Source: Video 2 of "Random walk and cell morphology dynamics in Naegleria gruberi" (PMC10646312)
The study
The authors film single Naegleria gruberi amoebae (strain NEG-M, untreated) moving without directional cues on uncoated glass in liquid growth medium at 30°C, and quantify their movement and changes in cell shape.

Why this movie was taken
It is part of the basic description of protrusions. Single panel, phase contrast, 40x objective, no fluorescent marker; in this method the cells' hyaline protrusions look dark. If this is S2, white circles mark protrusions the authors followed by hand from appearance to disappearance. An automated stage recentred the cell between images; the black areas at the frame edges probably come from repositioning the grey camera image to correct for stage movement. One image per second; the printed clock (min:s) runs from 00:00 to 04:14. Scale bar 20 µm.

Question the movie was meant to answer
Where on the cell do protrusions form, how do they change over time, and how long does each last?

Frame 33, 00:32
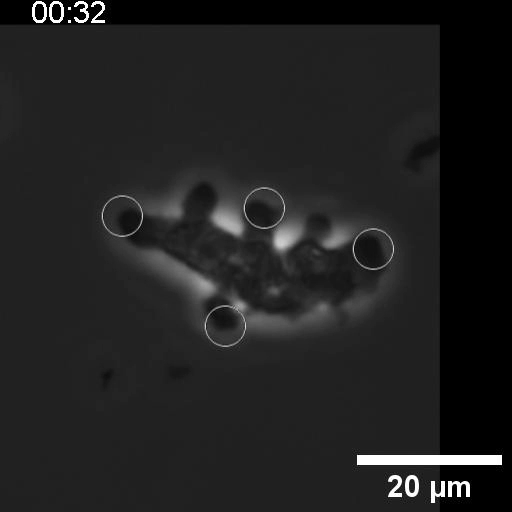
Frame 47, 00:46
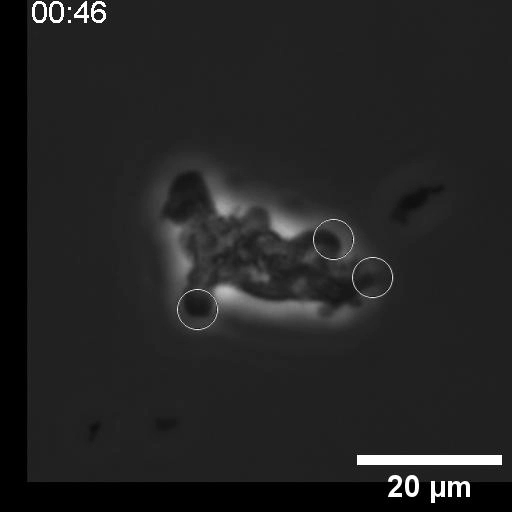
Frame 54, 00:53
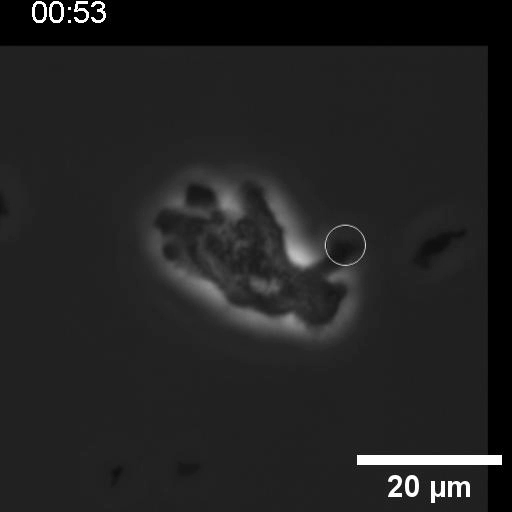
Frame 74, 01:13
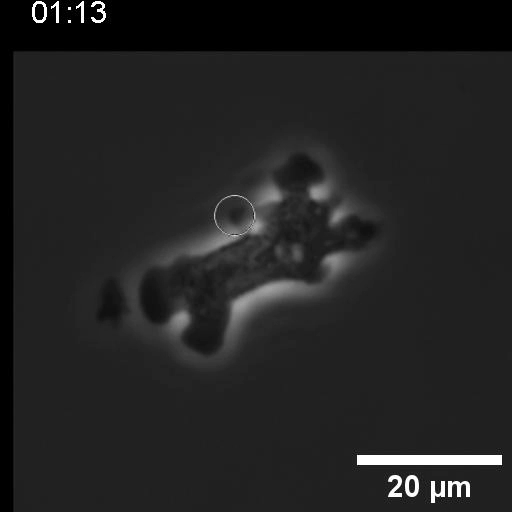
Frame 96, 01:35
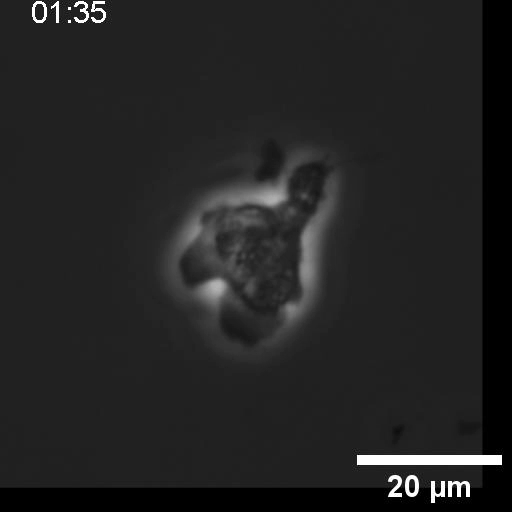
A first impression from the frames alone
An arm's granular core often turns pale before that arm is withdrawn. Several arms develop a pale, rounded granular core bounded by a dark rim and often joined by a neck, then lose. The 00:14 lobe is pale before only stubs remain; the 00:29 trailing arm is gone after 00:35; the 01:19 losing end collapses by 01:28; the 02:03-02:10 arm retracts after 02:07; the 02:30 side arm is narrowing from 02:36. Size, filling and a dark cap failed to predict survival in the notes, so this may be a better early sign. Inference: the arm thickens or lifts from the glass, or cytoplasm is trapped behind a neck, before contraction wins. The central body at 01:41 and the front body at 03:44 also turn pale, so the sign would apply to arms only. The long arm at 04:13 also has a pale core; the rule would predict its loss, but the movie ends.

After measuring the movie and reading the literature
Pale amoeba arms: half lost, half kept
Arms of a crawling Naegleria amoeba do develop pale, bright cores, but 7 of 15 pale arms that could be scored in this movie survived or became part of the front, so paleness is not a dependable warning of withdrawal; a weak bias towards loss could be neither shown nor excluded.

A crawling Naegleria sends out several arms at once and keeps few. The first reader proposed an early sign of loss: the arm's granular core turns pale. The tests needed were a count of pale arms that survive, a comparison with dark arms, and a height measurement. The first came out against a dependable rule, the second was inconclusive, and the third cannot be done with these movies.

The pale cores are real. The lower-left lobe brightens from 49 grey levels at frame 10 to 127 at frame 17 and falls to 80 at frame 20, while a body point in frame 15 reads 35. Global focus drift cannot do this. The forked end at 01:19 is barely paler than ordinary cytoplasm.

The described order only partly holds. The 00:14 lobe extends a dark cap and darkens before it goes. The long arm lengthens after its pale phase and withdraws once dark. The side arm advances while pale.

Of 15 pale arms I could score, 8 were withdrawing ten seconds after peak paleness and 7 were kept or joined the front. The arm pale at frame 204 leads the cell afterwards, and the authors' circle stays on it until frame 237. In movie 4, the left arm doubles in brightness, draws back slightly, then advances about 9 um in ten seconds as the new front; the paper prints it as the leading end in Figure 2B.

I then compared pale and dark arms, using shuffled crops of nine author-circled protrusions. Their durations match the first nine points of Supplementary Figure S1, so the movie is S2. Pale crops were within 10 s of the end in 6 of 10 cases, others in 18 of 61. That leans towards the first reader, but it is not significant (p = 0.18; p = 0.39 with mild cases), comes from five tracks, and uses only protrusions chosen because they vanish. A weak bias remains possible.

What is seen is a transient local brightening in arms with either fate. Its cause is untested. Heaped or lifted cytoplasm is the likeliest reading, but footprint against brightness showed no significant relation, and some round bulbs may be vacuoles or trapped halo. Protrusions last about half a minute, so many features will precede a loss by chance. These counts concern one cell, with a counterexample from one other; fates were scored by eye.

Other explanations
(1) Paleness raises the chance of early withdrawal without determining it. For: 6 of 10 pale crops against 18 of 61 others end within 10 s; median time left 9.5 against 17 s. Against: p = 0.18, p = 0.39 with mild cases, no excess at 5 s; all circled protrusions were chosen by the authors because they disappear; 7 of 15 pale arms survive. About 0.25. As a dependable sign: about 0.05.
(2) Global focus drift. Against: body 35 and lobe core 100 in one frame. About 0.05 as the whole cause; local lifting out of focus is not excluded.
(3) Base rate and missing comparison. Protrusions last 31 s on average, so many are lost soon after any feature is noted. About 0.7 as the main reason the rule looked good.
(4) Some round, smooth, saturating spots (frames 29, 40, 131, 204) may be vacuoles or trapped halo light, unlike the granular pale lobes. About 0.3 for some cases; untested.

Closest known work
Nearest opened: PMC10646312 (source; passages, Figures 1-2, Figure S1): same cell and same protrusions, giving lifetime but not brightness or a fate sign. PMC12687775 (passages opened): N. gruberi lamellar protrusions and blebs told apart by DIC and actin staining; no fate prediction in the passages returned. PMC7425996 (passages opened): Dictyostelium Scar/WAVE phosphorylation, stimulated by adhesion, controls pseudopod lifetime; related only to the untested lifting idea. Abstracts only: PMC6988830 (halo and shade-off in moving Acanthamoeba), PMC7725310 (pseudopod start and stop). Left as new: only that pale cores occur in both lost and kept arms of this cell, a minor descriptive point.

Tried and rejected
Two automatic outlines failed because pale cores match the halo in brightness. The shuffled test hid times, but I had already seen the movie, so it is only partly blind. Footprint against brightness was not significant. Neck width was not measured. A bulb-with-thin-neck rule was considered and dropped: very few cases, and movie 4's tail bulb persists from about frame 49 to 70. Searches on phase brightness and thickness, streaming reversal, and Naegleria adhesion found no direct match.

